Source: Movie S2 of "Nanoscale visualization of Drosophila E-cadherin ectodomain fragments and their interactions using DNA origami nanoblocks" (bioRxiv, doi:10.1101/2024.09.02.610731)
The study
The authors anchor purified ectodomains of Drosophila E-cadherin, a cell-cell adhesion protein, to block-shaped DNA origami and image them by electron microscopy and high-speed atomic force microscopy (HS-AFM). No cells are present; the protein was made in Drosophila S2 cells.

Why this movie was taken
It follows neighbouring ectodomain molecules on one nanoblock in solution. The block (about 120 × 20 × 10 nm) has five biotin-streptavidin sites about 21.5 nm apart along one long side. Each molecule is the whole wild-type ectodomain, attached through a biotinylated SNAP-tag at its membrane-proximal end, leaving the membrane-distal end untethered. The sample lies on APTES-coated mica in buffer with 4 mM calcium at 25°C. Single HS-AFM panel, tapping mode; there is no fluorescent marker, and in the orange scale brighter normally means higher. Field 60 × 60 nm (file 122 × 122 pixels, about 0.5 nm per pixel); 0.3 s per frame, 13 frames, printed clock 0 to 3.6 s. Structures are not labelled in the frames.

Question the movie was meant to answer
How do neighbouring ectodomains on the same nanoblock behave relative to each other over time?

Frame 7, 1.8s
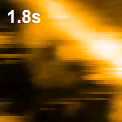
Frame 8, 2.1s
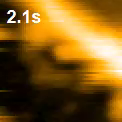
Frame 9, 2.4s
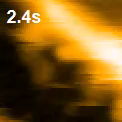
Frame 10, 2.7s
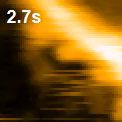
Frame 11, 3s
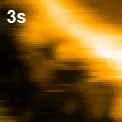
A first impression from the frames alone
Loss of the link and arrival of a lasting protein patch fall in one scan, with a possible mid-scan landing edge. Seen: the bar at 2.1 s is gone at 2.4 s, when low material first appears as a broad patch between the next two knobs. It ends in an abrupt scan-line step. By 2.7 s the patch continues past the step and it stays to 3.6 s. Inference: the neighbour's distal part let go and settled near its own anchor. If the slow scan ran from the step toward the bar, the step is the moment of landing, and the bar's place was recorded within a fraction of the 0.3 s frame afterwards. That would time the release and recapture far better than the frame interval does. The frames do not prove that the same protein moved.

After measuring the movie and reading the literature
Link lost; new patch not proven the same protein
In one movie, a protein bridge between two neighbouring adhesion molecules breaks up just as a patch beside the block becomes lasting, but the same patch had appeared once before with the bridge intact, and the bridge's gap partly refilled afterwards without the patch shrinking, so nothing shows that one protein moved from one place to the other.

Neighbouring E-cadherin ectodomains on this block can touch by their free ends. The first reader saw that contact lost at 2.4 s as a lasting patch arrived, and proposed that the patch is the released protein and that its cut edge times the landing.

What cannot be tested comes first. The paper does not give the slow-scan direction, raw heights were not available, and nothing labels either protein. The proposal needs all three.

The change itself is real. The bar has no row above threshold in frame 9 after seven or more of nine in frames 5, 6 and 8. The patch brightens in frame 9, stops in one line at rows 52/53, and is present in 5 of 5 frames from then on.

The link between them is weak. Of the two largest patch gains, only one came with bar loss: in frame 5 the same place, with the same column centre, held a patch that ended as sharply while the bar was intact. Of the two largest bar drops, only one came with patch gain. Across 12 steps bar and patch are not significantly anticorrelated (r about -0.2, p 0.2-0.3), and the sign reverses without the single joint step. The patch gained about twice what the bar lost. The bar zone almost refilled in frame 10, in streaks, while the patch stayed.

Some evidence favours the first reader. The largest patch gain and complete bar loss share one frame; only that patch lasts; and a line-order test leans toward the bottom-to-top direction a landing needs. That test was not confirmed in Movies S1 or S3, and simulations show it can give the wrong sign. If the edge is a landing, it is still no clock for release: the bar could have gone any time after its lines were scanned in frame 8.

Cut edges are common in this movie: 9 of 13 frames contain one somewhere, against 2 of 6 in S1 and 1 of 26 in S3. One HS-AFM frame mixes times (PMC7592071), and a tip can break bonds on origami (PMC7496922). Which cause acts here is untested.

The paper reports the release, and Fig 4E prints frames 5 and 9. Its arrowhead for the freed tip lies near a faint spot present in all 13 frames.

Most likely this is the reported unbinding, beside material that fluctuates on its own; one event cannot say more.

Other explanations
(a) The bar protein let go and settled as the patch, landing at the f9 edge (first reader). Needs slow-scan direction, matched volume and protein identity: the first and last cannot be tested here, and volume came out against it (2.0x), though colour is not calibrated height. For: same-frame change; patch stays from f9, which is simplest if the edge is a landing; a line-order test leans bottom-to-top in S2 (lateral shift -0.16, shuffle p 0.0003; line height -0.12, p 0.009). Against: S1 and S3 do not confirm direction (p 0.44-0.68), simulated scans of known order gave the wrong sign in 5-36% of runs, the f5 visit, and the f10 refilling. About 0.2.
(b) The tip displaced the material, causing the release or the cut edges. For: fast-axis streaks; published tip-driven loss of streptavidin from biotin on DNA origami (PMC7496922). No force series or retrace here, so untested. About 0.15.
(c) Top-to-bottom scan, edge is a departure; needs an extra departure and return between f9 and f10. About 0.1.
(d) Repeated frames, background drift or display rescaling: frame differences 23-35 with no repeat; background 11.5-18 and steady lobe 126-147 throughout. Rejected.

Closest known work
Nearest: the source preprint, 10.1101/2024.09.02.610731 (opened), which reports this release. Left over: the patch and its cut edge, unmentioned but unproven as a recapture.
PMC7592071 (passages opened): one HS-AFM frame mixes times and can miss or duplicate part of a molecule. Same principle as the edge; other proteins.
PMC8325961 (passages opened): HS-AFM of Drosophila cadherin ectodomains; strong fluctuations under the tip, hinge, dimers rarely seen, tip interference suggested. No origami, no release event.
PMC7496922 (passages opened): tip breaks streptavidin-biotin bonds on origami; no cadherin.
PMC10077026 (passages opened): line scanning is faster than whole frames; general method.

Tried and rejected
Scan direction from line-order correlations: leans bottom-to-top in S2 only; I do not rely on it. Whole-zone volume ratios were streak-sensitive (1.5 to 10.6 by later frame, reversed for f9-f10), so I used medians, which still count the f10 streaks as bar (14,976). Withdrawn from my first draft: Movie S1 as a single-ectodomain control. Its edges in f5-f6 were weaker (48 and 57), it has 6 frames, and I did not count the ectodomains on its block. Six searches found no paper on this joint event.

